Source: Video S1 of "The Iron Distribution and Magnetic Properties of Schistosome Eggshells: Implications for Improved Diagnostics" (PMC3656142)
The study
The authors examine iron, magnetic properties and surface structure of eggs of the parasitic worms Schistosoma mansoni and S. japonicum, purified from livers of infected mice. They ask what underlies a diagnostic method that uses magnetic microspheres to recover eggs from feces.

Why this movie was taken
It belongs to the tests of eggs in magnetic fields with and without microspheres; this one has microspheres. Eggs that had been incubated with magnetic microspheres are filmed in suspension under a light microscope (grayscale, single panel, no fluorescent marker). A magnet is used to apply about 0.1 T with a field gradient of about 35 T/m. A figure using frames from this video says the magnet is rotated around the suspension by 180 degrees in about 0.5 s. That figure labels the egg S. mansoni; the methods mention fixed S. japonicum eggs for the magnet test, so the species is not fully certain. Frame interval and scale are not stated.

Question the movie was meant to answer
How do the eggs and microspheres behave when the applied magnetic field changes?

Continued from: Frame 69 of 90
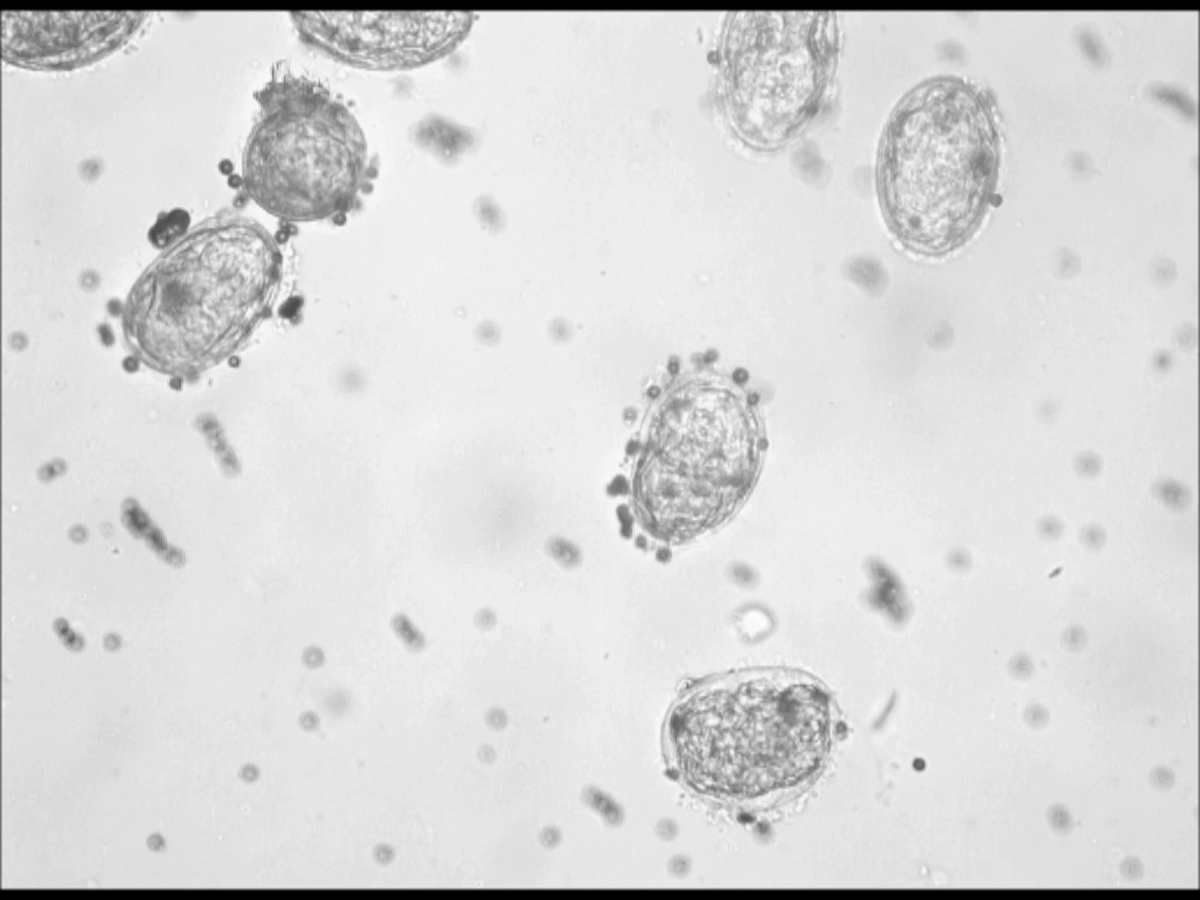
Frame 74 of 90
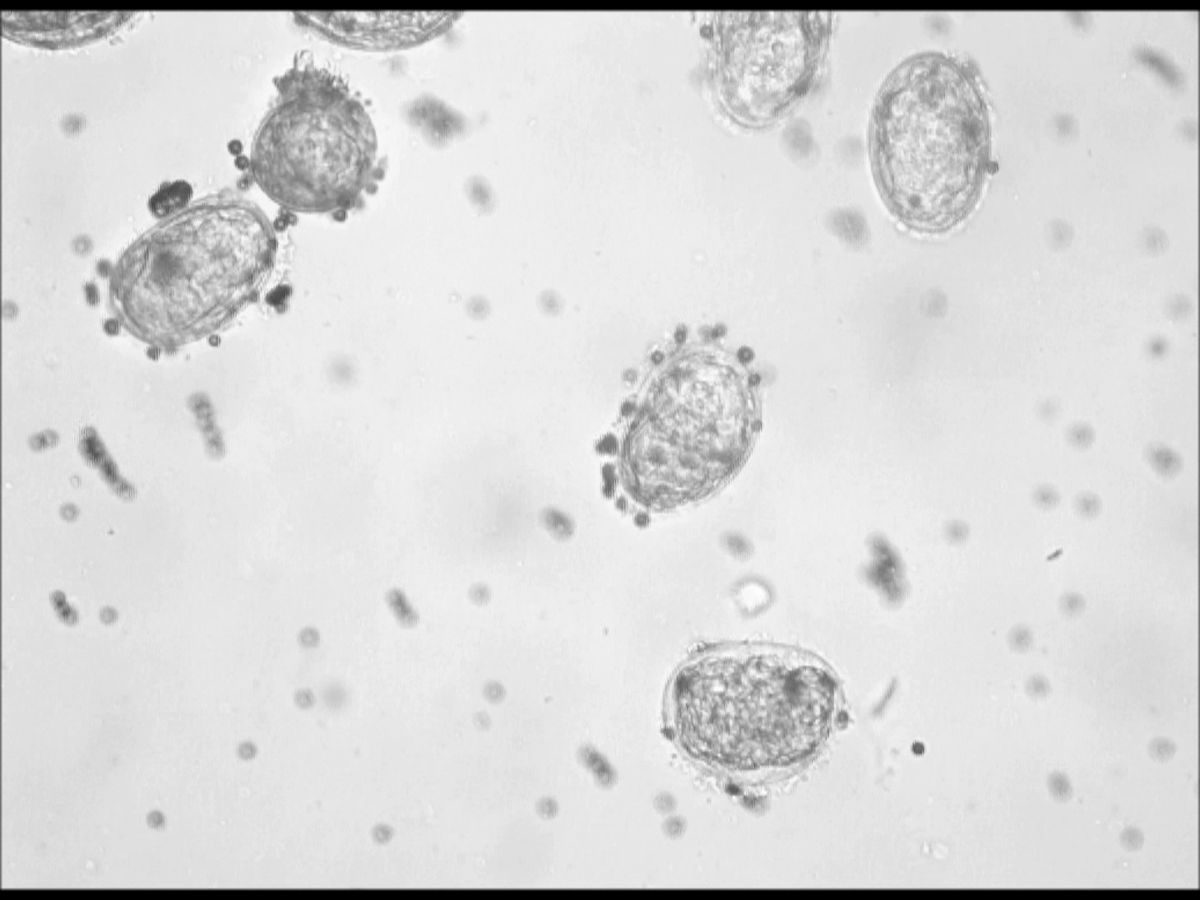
The eggs keep following a slowly turning field. The central, left-hand, rounded and lowest eggs, with their bound beads, all rotate clockwise by about 8 to 10 degrees, close to the 5 to 8 degrees of most free chains. That roughly constant lag supports eggs near magnetic balance, dragged by shell adhesions that show no slip.

The left-hand and rounded eggs also revolve about each other by the same angle, so their bead joint is carrying force as in a single body. Free beads just outside the left-hand egg move farther than most, in the direction its side sweeps, so the turning pair is probably stirring fluid around it.

The sparsely beaded right-hand egg again turns about 10 degrees anticlockwise, possibly through hidden beads or local flow. The largest chain still outruns a neighbouring bead about threefold, but another big clump drifts like single beads. This weakens my gradient-pull explanation; local flow or depth may matter more.

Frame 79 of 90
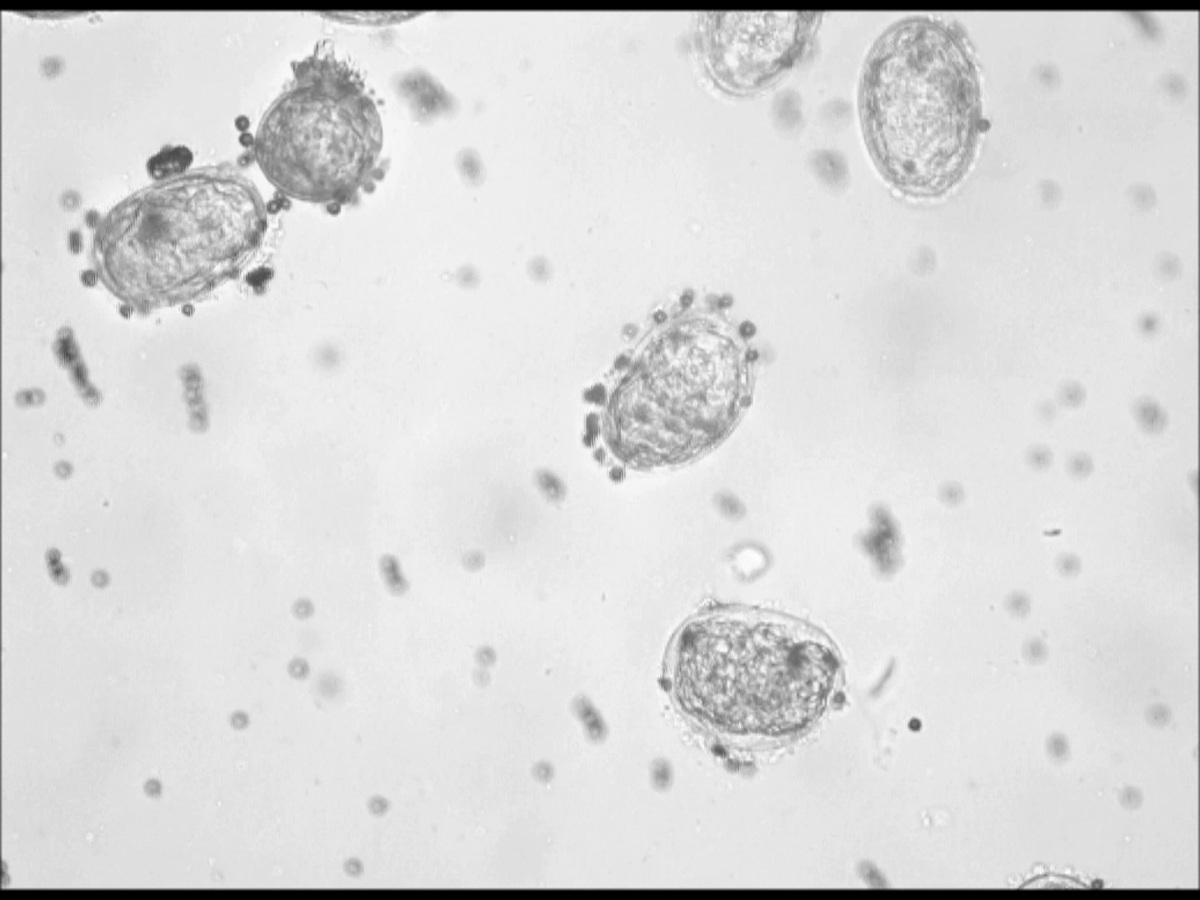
The eggs are still turning in step with the field: the central, left-hand, rounded and lowest eggs each rotate clockwise by about 10 degrees, as do most free chains. Bound beads keep their places, so shell adhesion keeps transmitting torque.

The joined pair revolves by the same 10 degrees at unchanged spacing, swinging the left-hand egg along the shared drift and holding the rounded egg back. The right-hand egg's anticlockwise turn is dying away, to only about 3 degrees. That fits a weakly driven egg at last nearing its own magnetic balance, though local flow cannot be excluded.

Two close free beads near the lowest egg now appear joined end to end, roughly along the chains' axis, and another pair has drawn closer. Attraction between field-magnetised beads would do this, although overlap in depth could mimic it.

The largest chain again outruns its neighbours more than twofold, but a similar-length chain beside it keeps pace with single beads, further weakening the idea that pull simply scales with bead number.

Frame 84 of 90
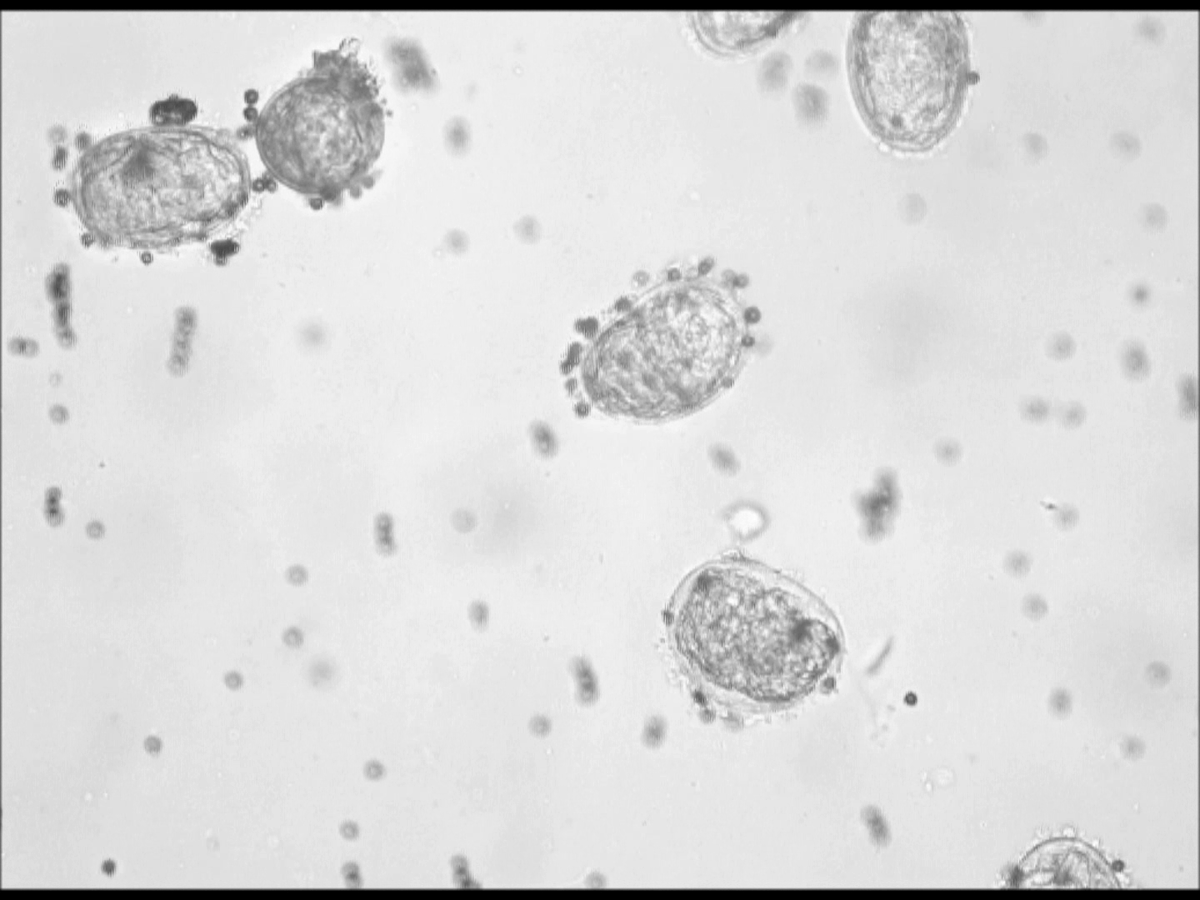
The field is probably turning faster now, and the bead-carrying eggs still keep pace. Free chains rotate clockwise by about 15 to 20 degrees, roughly double the previous interval, and the central, left-hand, rounded and lowest eggs turn the same way by a similar amount. No clear extra lag builds up, so bead torque still exceeds viscous drag comfortably at this rate. Bound beads and clumps hold their places on the shell despite the stronger turn.

The left-hand and rounded eggs revolve about 16 degrees at constant spacing, so their bead joint stays stiff. The right-hand egg hardly turns further, though it is leaving view.

The largest chain now moves little farther than single beads beside it, and all of them outpace mid-field beads. Local flow, partly stirred by the turning pair, therefore explains its travel better than my earlier gradient pull. Elsewhere, the two beads that were closing now look like a compact doublet, consistent with magnetic attraction.

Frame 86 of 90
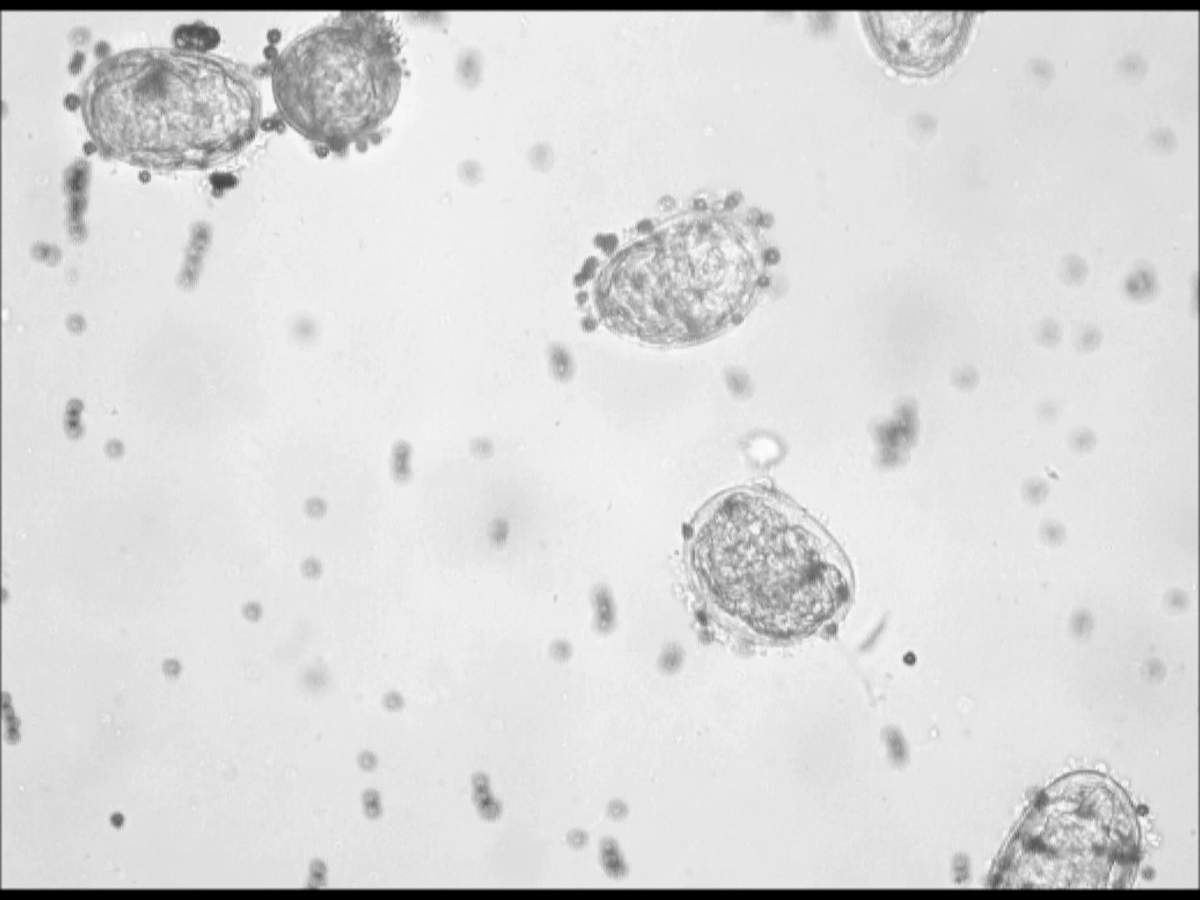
The eggs are still following the turning field while a stronger flow carries them along. The central, left-hand, rounded and lowest eggs rotate clockwise by about 8 to 12 degrees, against about 7 degrees for the clearest free chains, so bead torque still keeps up with viscous drag. Clumps keep their order along each shell, and the joined pair revolves by about 10 degrees without separating, so adhesion holds despite the faster transport.

Most eggs, chains and single beads shift together by nearly half an egg length, whether or not they carry many beads, which points to bulk flow rather than magnetic pull. Two dark, sharply focused beads travel only about 60 percent as far. Movement of the stage alone would carry everything equally, so that earlier alternative is less likely; these beads probably lie in slower fluid nearer a glass surface. The largest chain, below the left-hand egg, goes somewhat farther than its neighbours and closes on that egg, so a local pull on it is not excluded.

An egg that was only at the edge of view now shows much more of its shell, with only a few visible beads, showing again that loading varies between eggs.

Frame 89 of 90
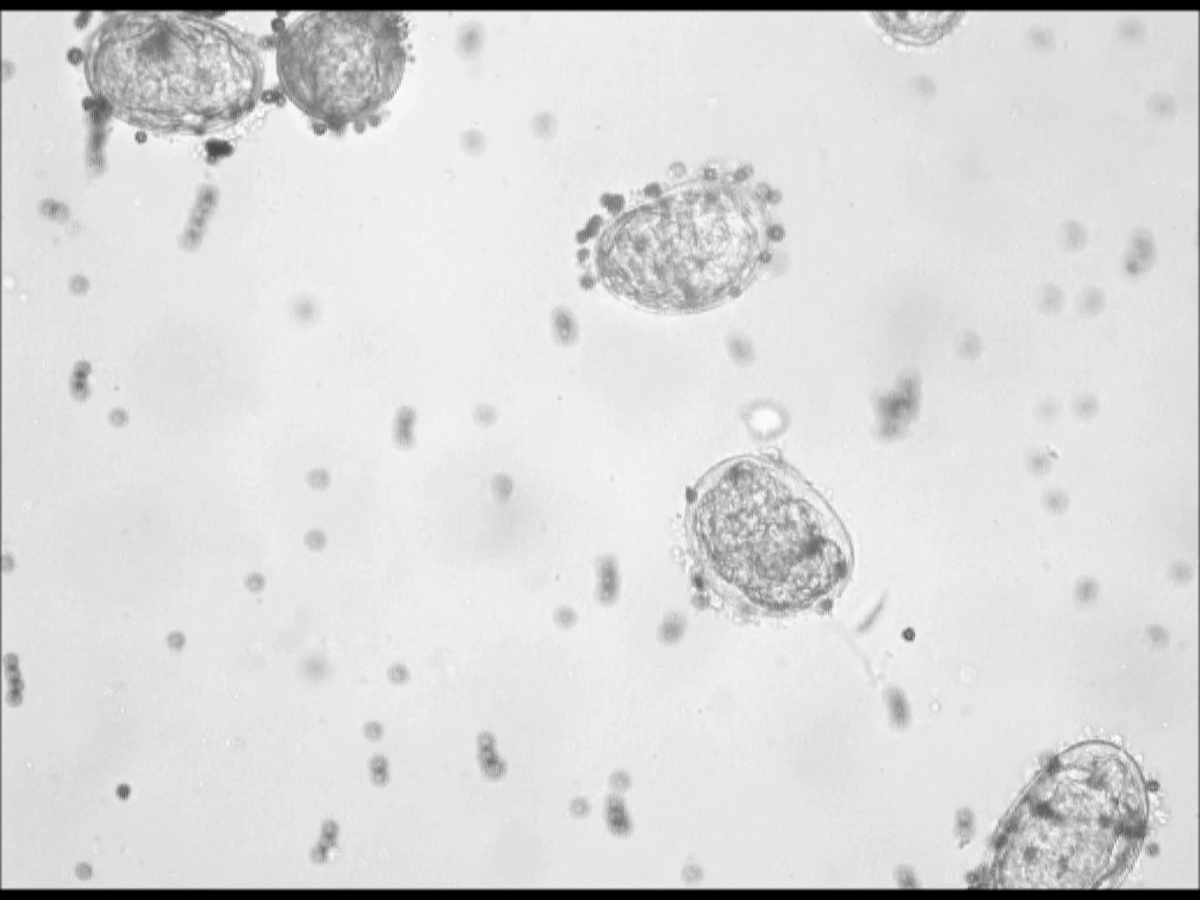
The field is still turning the eggs, and egg-bound beads may now be capturing more beads from the suspension. A long free chain below the left-hand egg travels more than one and a half times as far as neighbouring beads and closes on the shell, its end meeting a bound bead. Attraction between aligned bead moments strengthens steeply as a gap closes, so bulk flow no longer seems the full explanation for this chain's movement, as I suggested earlier. The chain is out of focus, however, so overlap in depth could mimic contact.

The central, left-hand and lowest eggs each rotate about 6 degrees clockwise, with their beads fixed in place, and the joined pair revolves by the same angle. The newly entered egg also turns about 6 degrees, its internal dark patches moving with its few visible beads, so sparse loading can probably suffice. The shared drift continues, and the two sharply focused beads still lag, consistent with slower fluid near a surface.

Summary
Schistosome eggs act here as passive, rigid capsules: magnetic beads adhere to their shells, take up torque from the field and transmit it through the shell to the whole egg. Free bead chains, which meet little drag, report the field direction first. Through frame 14 everything drifts together and only the chains turn, slowly clockwise. Between frames 14 and 19 the chains bend, swing and line up nearly parallel, before any egg has turned more than about 7 degrees. The eggs then follow anticlockwise, the lowest fastest, by almost 130 degrees up to frame 36. The central egg lags, then turns about 90 degrees between frames 41 and 51, as if its beads' net moment began nearly opposed to the field, and stops near frame 61. By frame 64 the chains have turned back clockwise, and through frame 89 the central, lowest and joined eggs follow them, with little added lag. Bound beads keep their places on the shell throughout. Late bulk flow carries eggs and beads along together, and by frame 89 a chain may have joined the left-hand egg. No shell visibly deforms and no miracidium visibly moves.

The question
The movie answers it partly. When the field direction changes, bead chains reorient first and bead-carrying eggs rotate later with their beads (frames 14 to 61), then keep pace with slower turning (64 to 89). Firm adhesion and torque transfer are clear. Net pulling toward the magnet is not: most translation looks like shared flow. The magnet is not visible, so its direction is inferred from the chains, and without a time scale the response cannot be matched to the 0.5 s rotation. This movie has no bead-free eggs for comparison, so it cannot separate bead torque from the shell's own magnetism, nor does it settle the species.

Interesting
1. Beads bind unevenly, both between eggs and around each shell; the central egg keeps dense and nearly bare stretches. Binding sites may reflect local microspines or retained host material. In earlier fecal tests beads without any ligand also recovered S. mansoni eggs, by an unknown mechanism [PMC2100366]. I am confident of the pattern in view, not its cause. Electron microscopy of the same eggs, before and after stripping the surface, would test it.

2. The sparsely beaded right-hand egg goes on turning anticlockwise while most other eggs turn clockwise (frames 64 to 79), then fades to a stop. It had turned only that way since about frame 24, so a weakly driven egg still catching up with the first field change seems likeliest. Hidden beads or local flow are possible, and shell iron is speculative. Imaging through depth, with bead-free eggs and nonmagnetic tracers in the same rotating field, would separate these.

3. Beads appear to bridge the left-hand and rounded eggs, which turn together in both directions, by nearly equal amounts, so the joint is stiff. Bridging could cluster eggs and aid recovery. I am fairly sure of the mechanical link, less sure that beads alone make it, since host material could contribute. Varying bead dose and counting clusters, with and without surface stripping, would test this.

